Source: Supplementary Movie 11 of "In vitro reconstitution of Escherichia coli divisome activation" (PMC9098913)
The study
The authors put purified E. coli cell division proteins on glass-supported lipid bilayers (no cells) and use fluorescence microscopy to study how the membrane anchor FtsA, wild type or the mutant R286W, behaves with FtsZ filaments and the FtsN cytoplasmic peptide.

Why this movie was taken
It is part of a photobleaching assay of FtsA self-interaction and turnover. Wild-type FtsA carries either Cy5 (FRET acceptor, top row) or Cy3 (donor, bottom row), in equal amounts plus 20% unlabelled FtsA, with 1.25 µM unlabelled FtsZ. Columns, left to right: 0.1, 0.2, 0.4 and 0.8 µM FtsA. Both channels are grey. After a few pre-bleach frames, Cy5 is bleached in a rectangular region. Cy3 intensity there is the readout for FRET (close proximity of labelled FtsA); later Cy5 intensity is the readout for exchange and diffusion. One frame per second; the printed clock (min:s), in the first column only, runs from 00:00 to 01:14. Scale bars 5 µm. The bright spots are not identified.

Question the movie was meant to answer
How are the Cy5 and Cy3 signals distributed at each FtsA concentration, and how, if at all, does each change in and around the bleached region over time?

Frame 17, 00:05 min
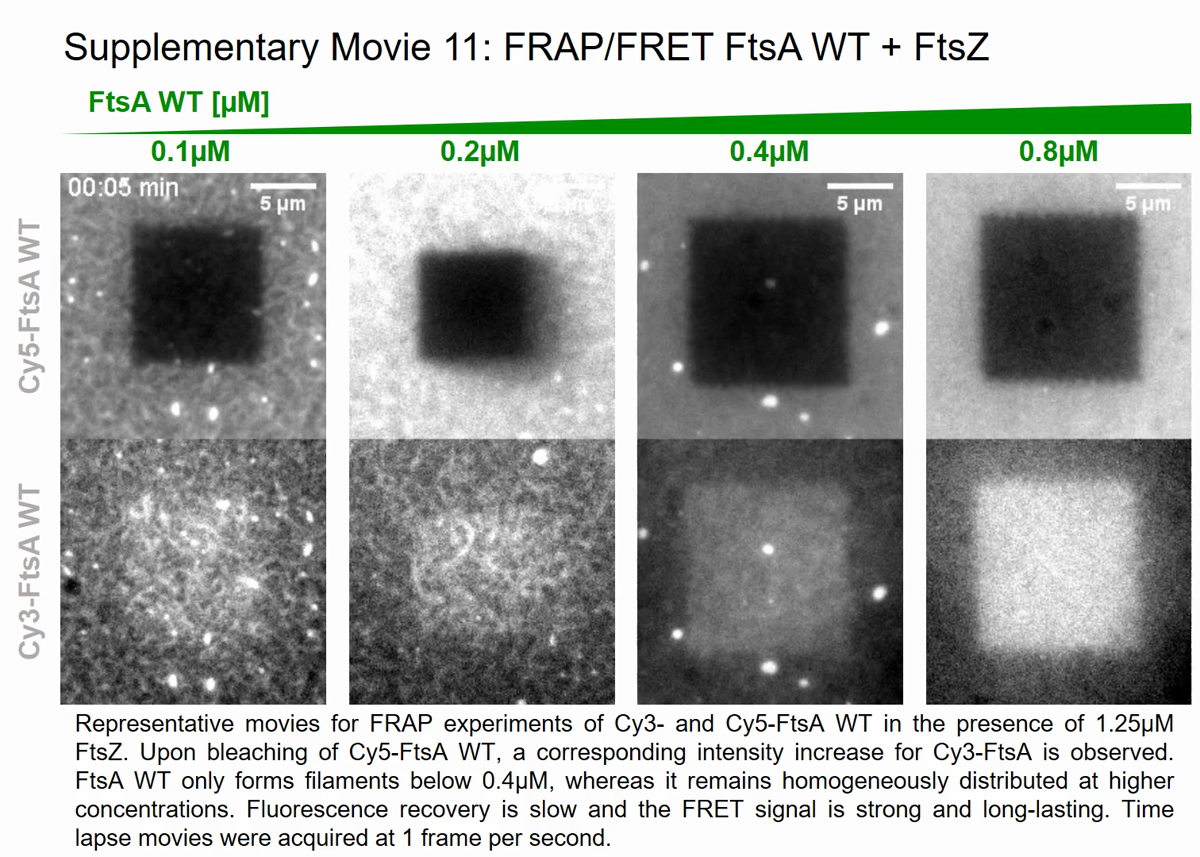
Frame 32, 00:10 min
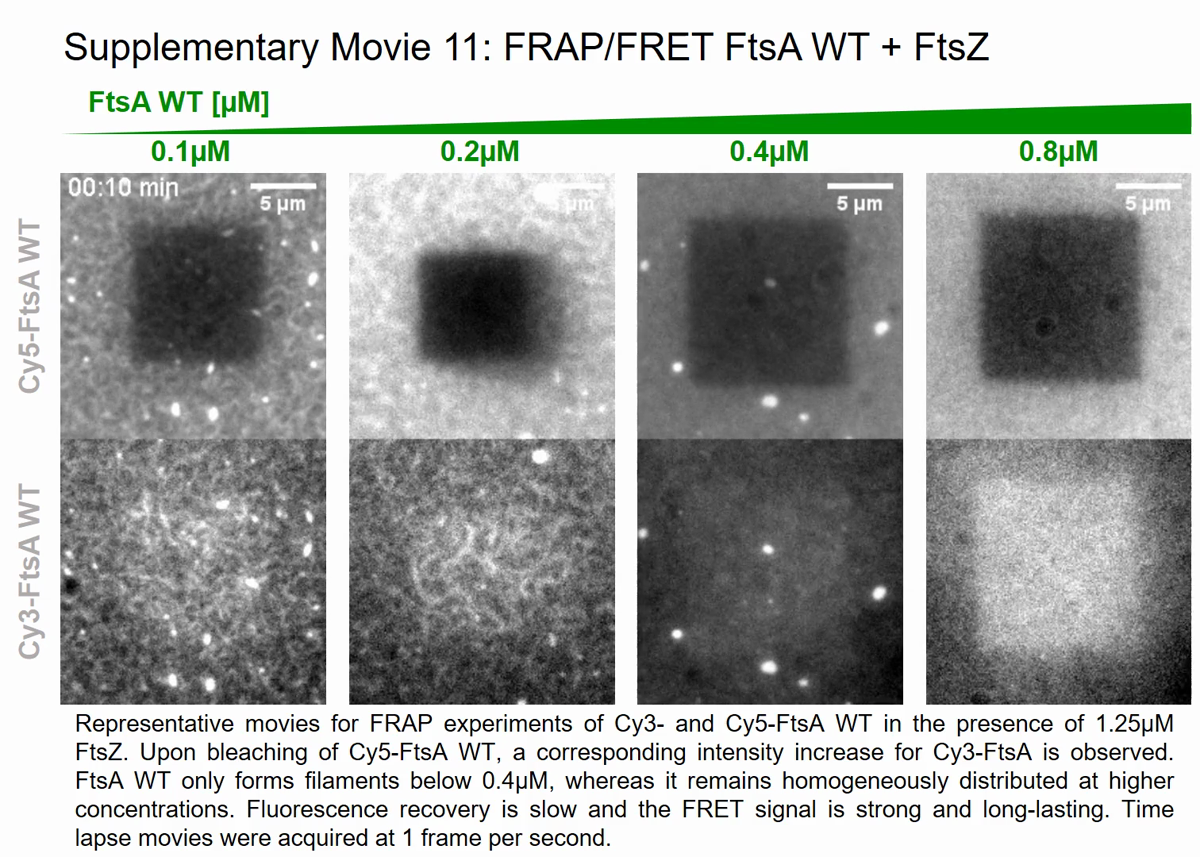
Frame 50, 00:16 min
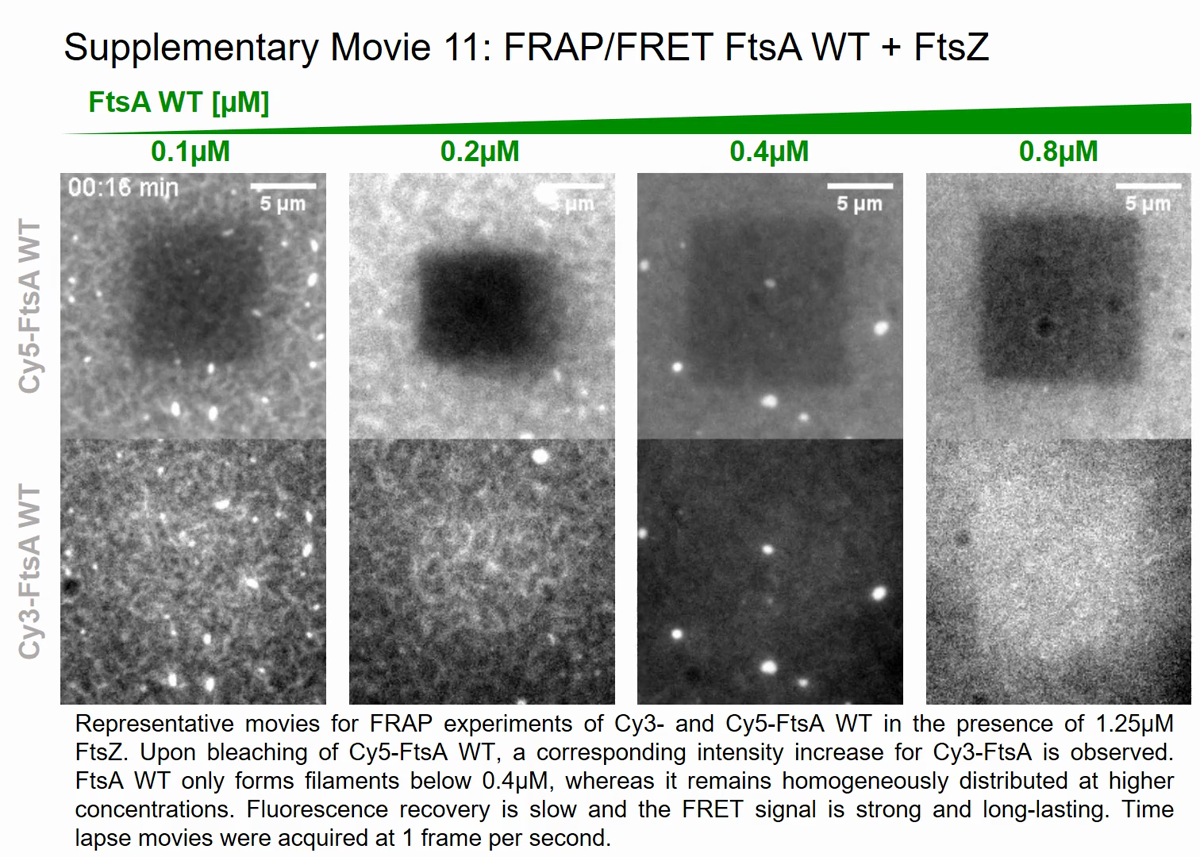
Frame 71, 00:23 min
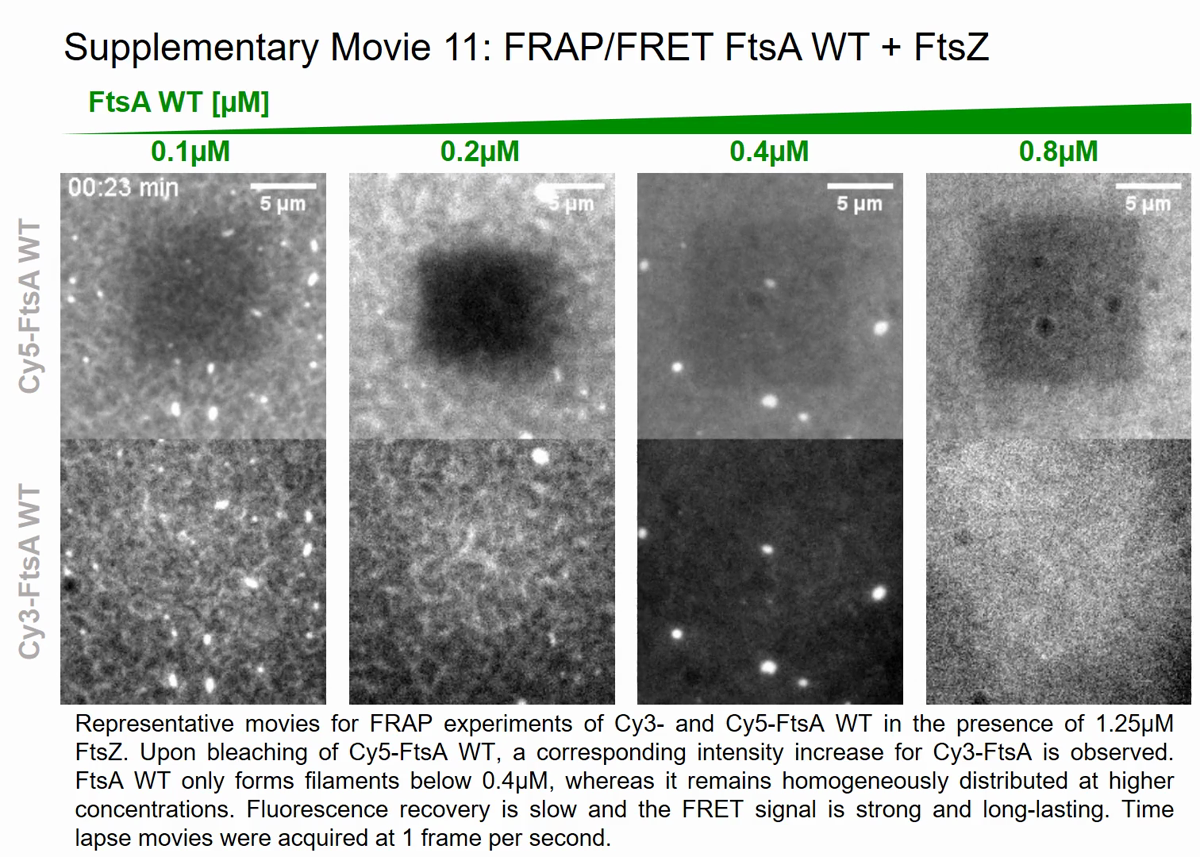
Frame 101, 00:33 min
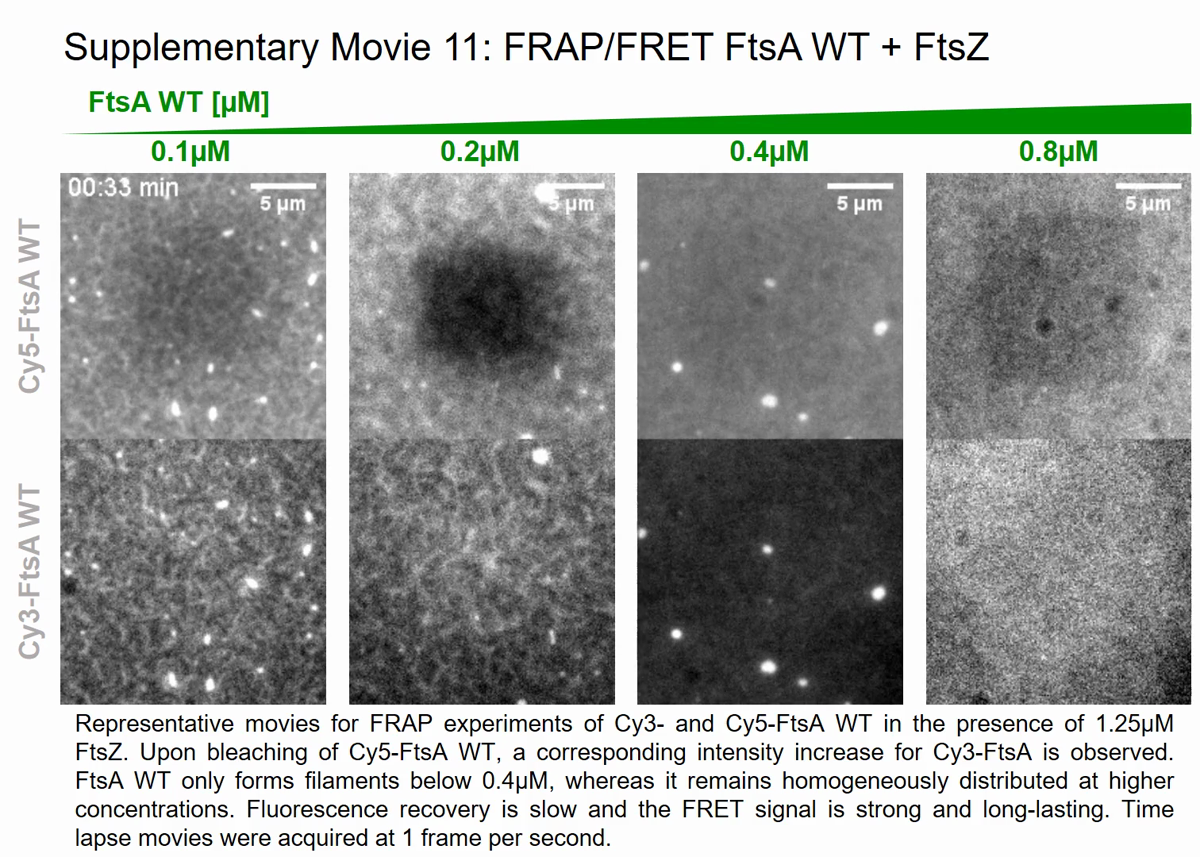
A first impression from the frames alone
In the even layers the donor gain disappears well before the acceptor has returned. Frames: at 0.4 µM the Cy3 rectangle is gone by 00:23 while the Cy5 rectangle is still discernible. At 0.8 µM Cy3 is lost by 00:33 with a Cy5 deficit remaining. In the meshes the two fade nearly in parallel. This also sits awkwardly with the caption's 'long-lasting' FRET signal at high FtsA. Known: a donor with several acceptors in range is quenched by the first few to return. Inference: the difference may report how many FtsA neighbours each molecule has, many in the dense sheet and few (one or two) along strands, so the Cy3-versus-Cy5 curve could serve as a measure of FtsA oligomer geometry. Alternatives are a fading Cy5 photoproduct seen in the Cy3 channel or Cy3 bleaching.

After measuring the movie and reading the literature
Donor glow can fade without acceptor return
In the two even FtsA layers (2 of 4 columns) the donor brightening vanishes before the bleached acceptor has fully returned and then falls below its starting level, which energy transfer alone cannot do, so the mismatch is not a usable count of FtsA neighbours; donor bleaching is the likely but untested cause.

First the limits: Cy3-only and Cy5-only samples and raw camera files, which would identify the cause, were not available. What follows separates what is seen from what is inferred.

When Cy5-FtsA is bleached in a box, Cy3-FtsA brightens because it has lost its energy acceptor; as Cy5-FtsA exchanges back in, Cy3 should dim. The first reader saw this dimming finish too early in the even layers.

Seen: in 2 of 4 columns (0.4 and 0.8 µM, one recording each) the Cy3 step across the box edge reaches zero at about 20 and 30 s with about 30% of the displayed Cy5 step left. At 0.2 µM the two are nearly parallel at first; 0.1 µM is mildly bent. Rescaling inflates the effect at 0.8 µM; after approximate correction that curve lies near plain quenching, and 0.4 µM a little below it.

The neighbour-count reading does not follow. Cy3 ends below its starting level, clearly at 0.4 µM and weakly at 0.8 µM; returning acceptors can only restore that level. And evenness does not sort the panels: an even R286W layer with little FRET is parallel, while R286W meshes are not, with rescaling doubts.

Inferred: donor bleaching during imaging, on top of ordinary quenching. In one even layer of Movie 16 the acceptor hardly returns (deficit 0.99), yet 59% of the donor gain goes within 80 images. By in/out ratio 3 of 4 panels there lose gain faster than acceptor returns, by edge step only 2 of 4. A model with donor bleaching matches the first ten seconds at 0.4 µM where quenching alone does not.

Several measurements go against this. The model's exchange rate was assumed; near the measured rate it fits less well. Its bleaching rate exceeds the pre-bleach fall and the loss in Movie 16. It misses the late overshoot. No overshoot appears at 0.1 or 0.2 µM or in the 11 panels of Movies 12, 13 and 16, some of which keep donor gain after the acceptor is back. Movie 16 alone cannot exclude a fading Cy5 photoproduct, although His-SUMO with both dyes shows almost no apparent FRET (Fig. 4g) and a photoproduct could not give the overshoot.

Fig. 3g already plots the mismatch for a wild-type curve, without comment. The nearest paper opened, PMC2571114, lists donor bleaching and photoproducts as corrections for this assay. What is left is a technical caution: donor decay here is not a clean clock for FtsA exchange. The paper's FRET efficiencies use the post-bleach rise and its exchange rates the acceptor, so its main conclusions are not touched by this.

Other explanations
1. Neighbour number/geometry: up to about 15% as an important extra. For: raw slopes 2.3-2.8 at 0.4 and 0.8 µM against 1.4 and 0.95; 0.4 µM stays below plain quenching after gain correction. Against: gain goes negative; 0.8 µM comes close to plain quenching; an even low-FRET layer is parallel (Movie 13, jump 1.23) while meshes with a high jump are not (Movie 12, rescaled). FRET strength and layer type are not separated by these movies.
2. Fading Cy5 photoproduct in the Cy3 channel: about 10%. For: it would also explain Movie 16; red dyes can photoblue (STAR RED and ATTO 647N, not ATTO 655). Against: His-SUMO with both dyes gave near-zero apparent FRET (Fig. 4g); it cannot give the overshoot at 0.4 µM. The no-acceptor control (Fig. S3e) does not test it.
3. Display artefact alone: unlikely at 0.4 µM, where the Cy3 step changes sign while a Cy5 step remains; a real contributor to size at 0.2 and 0.8 µM.
4. Cy5 bleaching outside the box raising Cy3 there: not supported at 0.4 µM (Cy3 outside falls).
5. Loss or redistribution of Cy3-FtsA from the membrane, focus change, unequal exchange of the labelled species: not tested.

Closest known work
Nearest: PMC2571114 (opened): acceptor-photobleaching FRET needs correction for donor bleaching, acceptor photoproduct and partial acceptor bleaching, and FRET protects donors. Same complications; no recovery time course. Left as new: only that this donor time course in FtsA layers is affected, a technical point.
PMC9098913 (source, opened): Fig. 3g shows the same order of decay for WT; no analysis of it in the passages read.
PMC6338835 (opened): an acceptor slows donor bleaching; other system.
PMC11543600 (opened): photoblueing of red dyes; no Cy5 data in the passages read.
PMC8160235 (opened): acceptor bleaching with several FRET partners; no exchange kinetics in the passages read.
PMC2778011 (abstract only): FRET with multiple acceptors.
PMC5508204 (abstract only): FtsA minirings, often in hexameric arrays; makes many neighbours plausible, the abstract mentions no FRET.

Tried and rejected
In/out ratios alone depend on display offset in rescaled panels, so edge steps and noise-gauged gain were also used. Movie 12/13 acceptor curves with a flat initial shoulder were not trusted quantitatively; the +FtsN+Z Cy3 panel is 71% saturated at the bleach. A display background large enough to cancel the 0.4 µM overshoot would need a zero near 29 grey levels (hand calculation), but smoothed Cy3 there falls to 10-12. In Movie 16 the WT 2% panel is unchanged from about image 80 after the bleach, so only the earlier part counts; in WT 1% the edge step falls only 15.7 to 12.5, no faster than the acceptor returns, and R286W 1% does not show a faster step loss (5.98 to 3.73 against deficit 0.35). A check ran out of memory on folders I had not opened; nothing from them was used. No calls remained to test further movies, such as Movie 18.

